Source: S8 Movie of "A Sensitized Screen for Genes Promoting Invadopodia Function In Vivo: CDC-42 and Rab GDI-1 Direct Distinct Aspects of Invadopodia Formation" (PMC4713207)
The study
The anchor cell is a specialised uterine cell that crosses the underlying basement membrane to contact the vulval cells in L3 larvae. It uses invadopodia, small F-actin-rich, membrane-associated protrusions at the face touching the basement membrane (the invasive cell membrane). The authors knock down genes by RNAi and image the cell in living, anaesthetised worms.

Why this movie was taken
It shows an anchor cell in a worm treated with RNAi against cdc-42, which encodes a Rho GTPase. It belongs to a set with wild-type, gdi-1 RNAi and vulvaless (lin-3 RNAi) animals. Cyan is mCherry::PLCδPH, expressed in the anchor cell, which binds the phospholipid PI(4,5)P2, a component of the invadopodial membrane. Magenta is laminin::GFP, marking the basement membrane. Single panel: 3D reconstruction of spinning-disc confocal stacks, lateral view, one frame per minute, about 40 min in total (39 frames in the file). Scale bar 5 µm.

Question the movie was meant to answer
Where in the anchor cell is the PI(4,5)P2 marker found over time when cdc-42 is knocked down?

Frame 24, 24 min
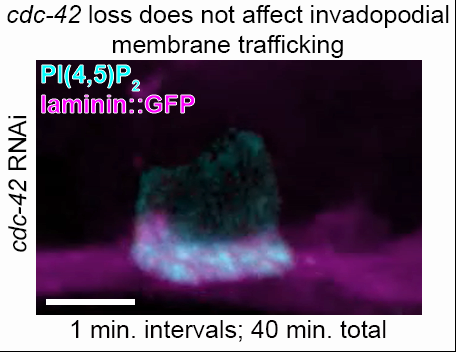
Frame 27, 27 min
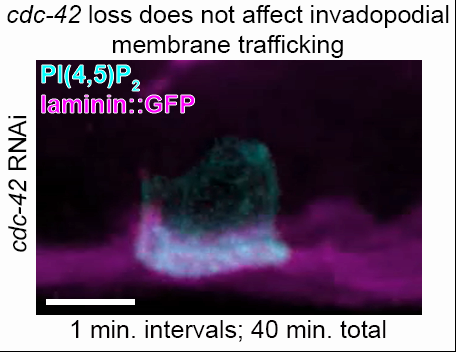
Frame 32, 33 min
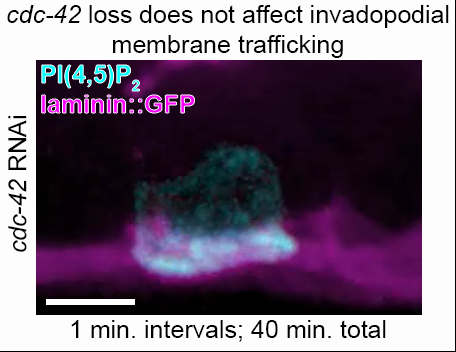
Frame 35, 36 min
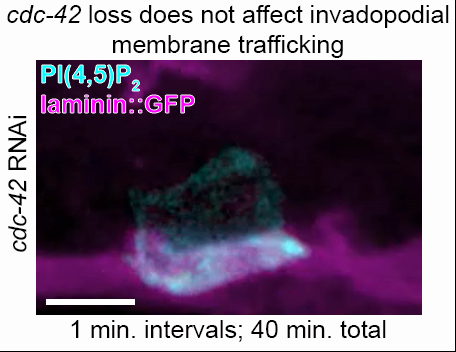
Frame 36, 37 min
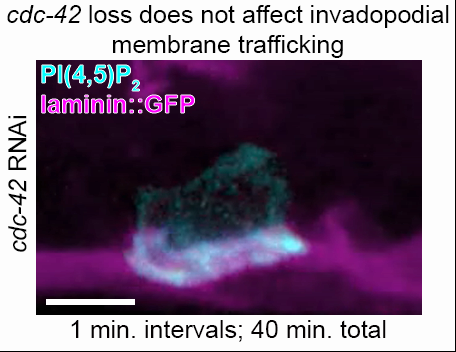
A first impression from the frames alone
The cell gets lower while its laminin-contacting base lengthens, with no clear breach. Seen: the apical edge comes down (projected height about 8.5 to just over 7 µm) while the base grows to about 10.7 µm, fastest after 31 min, and both feet come to splay beyond the flanks. Inference: a cell that keeps its invasive lipid polarised but does not penetrate may put membrane into spreading along the basement membrane. Weak actin-driven pushing with CDC-42 reduced would fit. The alternatives are rotation of the sample or squeezing by surrounding tissue, because the neighbouring laminin also changes shape.

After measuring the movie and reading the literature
Anchor cell widens and lowers after 31 minutes
In one worm with reduced cdc-42, the cell meant to break through a membrane looked lower and wider at its base by the end of a 40-minute recording, but nearby tissue changed too, and a single projected view cannot show whether the cell really spread.

The deciding test cannot be run: true height, volume and contact area need the original 3D stacks, and the movie gives one projected view of one cell. The only footprint test available, a ventral movie of a different cdc-42 RNAi cell, came out against spreading: 24.4 to 23.4 µm² over 24 min, though with an actin marker and unmatched stage.

What is seen is sound. In this one cell the base measures about 9.0 µm at frame 24, stays at 8.5-9.1 µm over frames 27-32 and then lengthens to 10.9 µm at frame 39, at all four threshold settings. Projected height goes from about 8.4 to 7.2 µm. The height falls mostly before the fast lengthening and partly rebounds at frames 35-37. The base was already 9.4 µm at frame 1 and shrank to about 8.0-8.7 µm first, so part of the later growth is recovery. Projected base area ends no larger than it began.

Much of the change is one of whole-cell proportions: an affine map takes frame 24 to 39 with 18% widening and 19% lowering. Total projected area is flat at one threshold but rises at two others, so constant area is not firm. Laminin stays continuous beneath the cell.

The surroundings change as well: the right-hand laminin dome becomes a peak, the left wrap drops, dorsal structures shift and the base tilts. Rotation alone is not a neat answer, because roll would lower but not widen the cell, and the right foot advances towards a laminin peak that stays roughly still. I infer modest real reshaping with its tissue, seen through a shifting view. The cause, and any role for CDC-42, is untested.

None of the five other movies repeats the full pattern. The wild-type base stays at 9.0-10.1 µm and does not lengthen, a point for a difference, but its height also falls at the end. The gdi-1 base lengthens from 10.1 to 11.5 µm while that cell gets taller. The lin-3 movie was not measurable. The last three cdc-42 frames exceed the wild-type range, one animal each.

Fig 6D prints what appears to be the same cell at 0, 29 and 40 min, with the flatter shape visible but not discussed. S3 Fig shows splayed feet in wild-type, gdi-1 and cdc-42 cells. A small open-access search found no report of a blocked anchor cell spreading. What remains new is a measured time course of one cell, of low interest.

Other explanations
1) Active spreading along the membrane because invasion fails with low CDC-42 (about 10%). For: right foot advances, base lengthens, lipid stays basal (fraction 0.65-0.69); final three frames (10.4-10.9 µm) exceed the wild-type range (9.0-10.1). Against: projected base area ends no higher than at the start; the gdi-1 base is longer (11.5 µm); wild-type cells also splay (S3 Fig); the ventral cdc-42 footprint does not grow (24.4 to 23.4 µm², 1 of 1). Failure to invade was not shown for this animal: the movie ends without a visible breach, and the paper reports delay in many cases.
2) Purely a change of view, by rotation or drift (about 20%). For: all neighbouring landmarks change, oblique rendering, left wrap recedes. Against: needs combined rotations to widen and lower at once.
3) Brightening or threshold artefact (under 5%): relative thresholds and the outline width both show the widening.
4) Ordinary pre-breach behaviour (overlaps with the above; not excluded): wild-type height falls late too, 8.3 to 7.0-7.3 µm at frames 37-39, but its base does not lengthen. Stages are not matched.

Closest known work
Nearest: PMC4713207 (opened): same cell in Fig 6D, splayed feet in S3 Fig; what is left as new is only the measured time course of one cell. PMC7815685 (opened, selected passages): review; MIG-2/Rac can compensate when CDC-42 is absent, protrusions supply force; no spreading of a blocked cell in the passages read. PMC5061546 (opened, selected passages): tissue growth slides basement membrane after invasion, a later and different event. PMC13588180 (opened, search passages only): invasion screen, no relevant passage found. PMC4771172 and PMC9751802: seen in listings, not opened. Searches cover open-access titles and abstracts only.

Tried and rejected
Fixed high threshold for the base was sensitive to brightness, so a relative threshold was used. A fixed threshold of 30 lost the dim cell top. Affine registration of flanking laminin is weakly constrained because the left band is featureless. The magenta speck above the cell could not be tracked reliably as a fiducial, and several fixed-threshold base outlines in that run merged with other image parts and were ignored. Measurement failed on the lin-3 movie, where the lipid is not basal. Ventral areas in a check used a wrong scale; corrected in a check. No duplicate frames.

